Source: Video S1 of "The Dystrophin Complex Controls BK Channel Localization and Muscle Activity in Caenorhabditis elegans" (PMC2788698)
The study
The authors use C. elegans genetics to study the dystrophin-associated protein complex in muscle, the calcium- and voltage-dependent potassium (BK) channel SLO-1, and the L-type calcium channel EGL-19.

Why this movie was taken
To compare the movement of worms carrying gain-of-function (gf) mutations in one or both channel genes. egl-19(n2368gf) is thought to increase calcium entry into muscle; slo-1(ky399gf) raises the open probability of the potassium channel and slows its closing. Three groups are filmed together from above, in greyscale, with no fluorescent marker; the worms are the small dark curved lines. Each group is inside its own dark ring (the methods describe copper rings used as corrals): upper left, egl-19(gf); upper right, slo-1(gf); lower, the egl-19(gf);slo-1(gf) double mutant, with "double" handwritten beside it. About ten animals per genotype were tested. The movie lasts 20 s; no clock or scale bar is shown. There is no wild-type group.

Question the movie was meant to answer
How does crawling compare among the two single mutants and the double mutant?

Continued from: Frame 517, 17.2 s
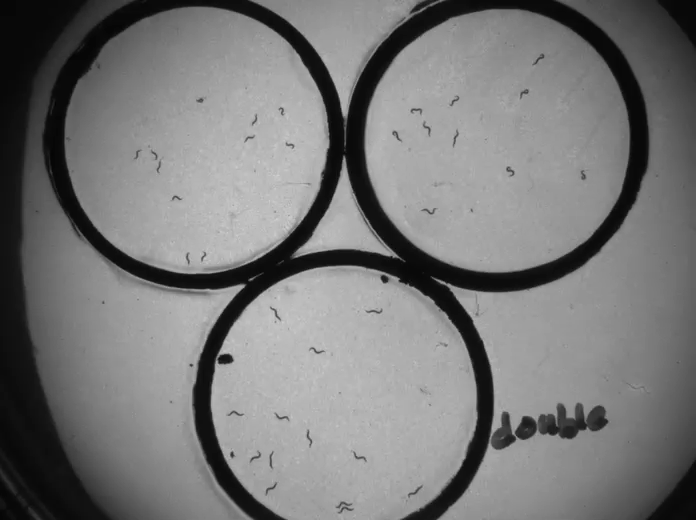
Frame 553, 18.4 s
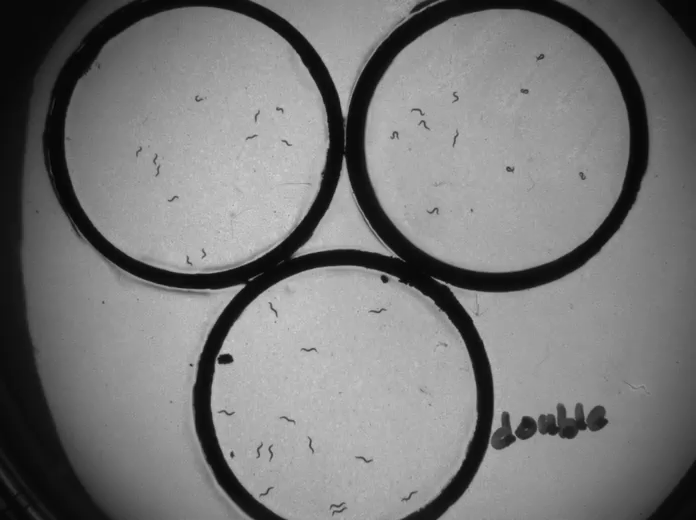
Most slo-1(gf) muscle opens and recloses bends without sustained travel. The animal that had just uncurled into a compact S winds up again within about a second, so its release was brief. Three others tighten into loops or knots, while an end-looped neighbour opens into a compact multi-bend shape and a hooked one becomes an S, all nearly in place. Two waves move along by about a quarter of a length, and the straighter worm still holds its pose. Both fit intermittent or badly timed drive that varies between animals, whether neuronal or muscular.

The double mutants propagate bends in order, most gaining about a third of a body length. The worm that left the speck swings its axis alongside its neighbour, and the two now carry similar S shapes. They are not touching, a clear gap separates them, so the match is more likely similar rhythm and chance phase than entrainment by contact.

In egl-19(gf), a knot opens into a hook and arcs become shallow waves. The three in a row again shift by roughly a quarter to a third of their short bodies, so they can crawl, though slowly.

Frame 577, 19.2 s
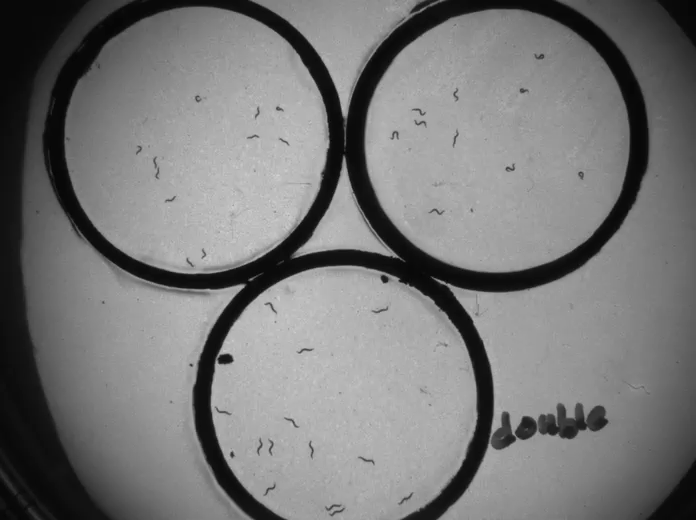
The double mutants go on passing dorsal-ventral contraction along the body in order: most slide about a fifth of a body length in 0.8 s, in different directions. The pair near the speck moves the same way with similar bends, but without touching, so similar speed and phase need no contact to explain them.

Most slo-1(gf) muscle again releases and recontracts nearly in place. One knot loosens into an S and two others partly open, while a compact S closes into a loop; one wave gains about a fifth of a length. The straighter worm has gained no ground throughout and has moved only its hooked end, slowly, several seconds ago, consistent with damped drive.

In egl-19(gf), a hook closes into a ring and an S becomes a hook, while two of the three in a row slip forward slightly.

Overall, both single mutants can bend, and some animals pass those bends along the body, but only the double does so fast and regularly enough for consistent travel: mid-body bends recur at roughly 0.5 cycles per second, against about 0.3 in egl-19(gf). That fits excess calcium entry and excess potassium efflux offsetting each other, though without wild type, full rescue cannot be judged.

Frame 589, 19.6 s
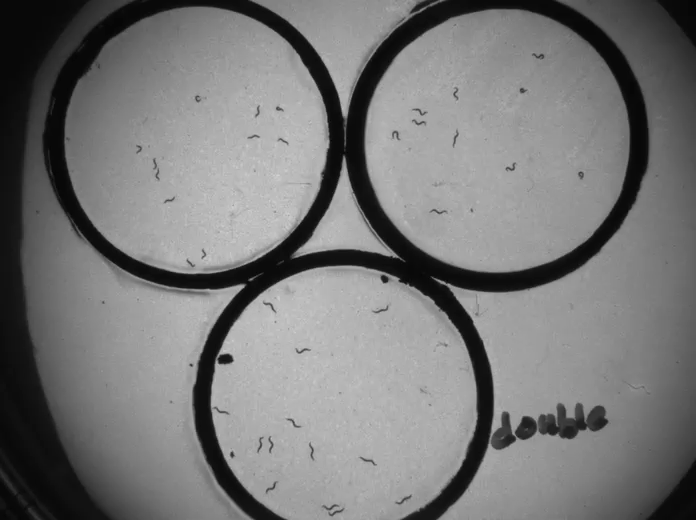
The double mutants keep the travelling wave running. Most slide about a tenth of a body length in 0.4 s along their own axes, and the crests of the central worm shift along its body as it advances, so dorsal and ventral muscle are still being activated in sequence. The pair near the speck also moves together, and the gap between them narrows but does not close, so similar speed with chance phase can explain their match.

Most slo-1(gf) worms remain uncoordinated with one another: one loop opens into a compact wave while a neighbour winds into a tighter knot, both in place. One wave flattens and creeps forward, and the straighter worm holds its pose, as intermittent or poorly timed excitation could produce.

The egl-19(gf) animals change little. One of the three in a row slips forward slightly and the closed ring stays closed, but 0.4 s is too short to call that sustained contraction.

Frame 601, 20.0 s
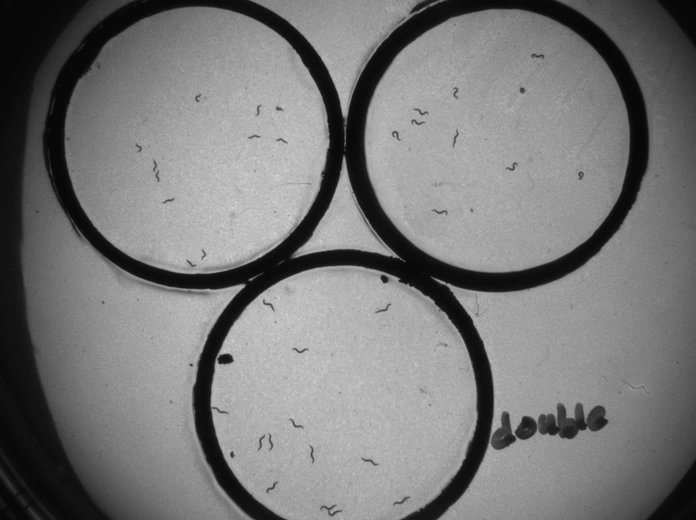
The egl-19(gf) ring that stayed closed at 19.6 s now opens into a small hook, so that deep contraction was transient and its muscle can relax. One compact animal barely changes, and most others shift only slightly.

The slo-1(gf) muscle remains active without common order: one S bends into a hook, a hooked worm closes one end toward a loop, and a knot tightens, all in place. Two neighbouring waves do slip slightly, while the straighter worm stays still.

The double mutants again advance by roughly a tenth of a body length, in different directions and with shallow waves, so ordered propagation lasts to the final frame. Their travel fits calcium entry and potassium efflux partly rebalancing muscle excitation, although slo-1 could also act in motor neurons. The movie measures neither current nor calcium, and offers no wild-type speed for comparison.

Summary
Crawling requires dorsal and ventral body-wall muscle to contract alternately, in a wave along the body. EGL-19 calcium entry drives contraction; SLO-1 potassium efflux helps end it and, in nerve terminals, limits transmitter release.

From 1.6 s the double mutants passed shallow bends along the body, about one cycle every 2 s, and advanced at about a quarter of a body length per second. They kept this up to 20.0 s; a few backed up, folded deeply and left on a new heading. Comparing 0.0 with 20.0 s, several ended four to five body lengths away.

The egl-19(gf) worms were about a third shorter but active. Their bends also travelled, so their muscle was not locked in contraction, but at only about one cycle every 3 to 4 s, and most worms switched direction at least once. Most ended within two of their short body lengths of where they began; one crawled steadily for about three and a half to four.

The slo-1(gf) worms were the most variable. Several wound into loops and released them out of step with one another, three ended about 1.3 to 2.6 lengths away, and one carried a regular, deep wave at the double mutants' rhythm along an arc that brought it back near its start. One never left its place.

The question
The double mutants crawl farther and more consistently than either single mutant. Worms in the upper half of their ring show it best across 0.0, 6.4, 11.8, 16.0 and 20.0 s. egl-19(gf) worms fall short mainly because their wave is slow, their bodies short and their direction changeable; relative to body length, each bend cycle carries them about as far as it carries a double mutant. slo-1(gf) worms are loopy and variable. The movie answers the comparison clearly, for 11 egl-19(gf), 10 slo-1(gf) and 13 double mutants. It answers the reason only partly: the result fits excess calcium entry and excess potassium efflux offsetting each other, but it shows neither current, calcium nor the tissue responsible. Other work traces the sluggish slo-1(gf) crawling to reduced transmitter release rather than to muscle (PMC2928805), so the balance may be struck partly between weak nerve drive and over-responsive muscle. Without wild type, full rescue cannot be judged. The stationary slo-1(gf) worm slowly unbent one hooked end between about 5 and 11 s, so it is probably alive but hardly driven, though passive relaxation cannot be excluded.

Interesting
1. Some single mutants move out and back. One egl-19(gf) worm beside the ring advances by almost one body length until about 10 s, then its wave reverses and it ends beyond its start; one slo-1(gf) worm shifts out until 8 to 9 s and returns. In egl-19(gf), net distance is typically only about a third of the path travelled, against about four fifths in the double mutants. Fairly sure; track head direction at higher magnification.

2. Double mutants are longer than egl-19(gf) worms and about as long as the extended slo-1(gf) worms. The slo-1 mutation may lower resting muscle tone, although age or growth could explain it. Fairly sure of the difference, unsure of the cause; measure age-matched worms before and after muscle relaxation, and express slo-1(gf) only in muscle or only in neurons.

3. Two double mutants that overlapped at 11.8 s lie side by side with matched bends by 15.2–16.0 s, and remain together at 20.0 s. Contact may entrain their waves, which would mean their motor rhythm still responds to mechanical input. But a second pair that never touched shows similar bends from 18.4 s, so chance is a real alternative. Weak evidence; compare bend phase in many touching and separated pairs, including touch-insensitive mutants.

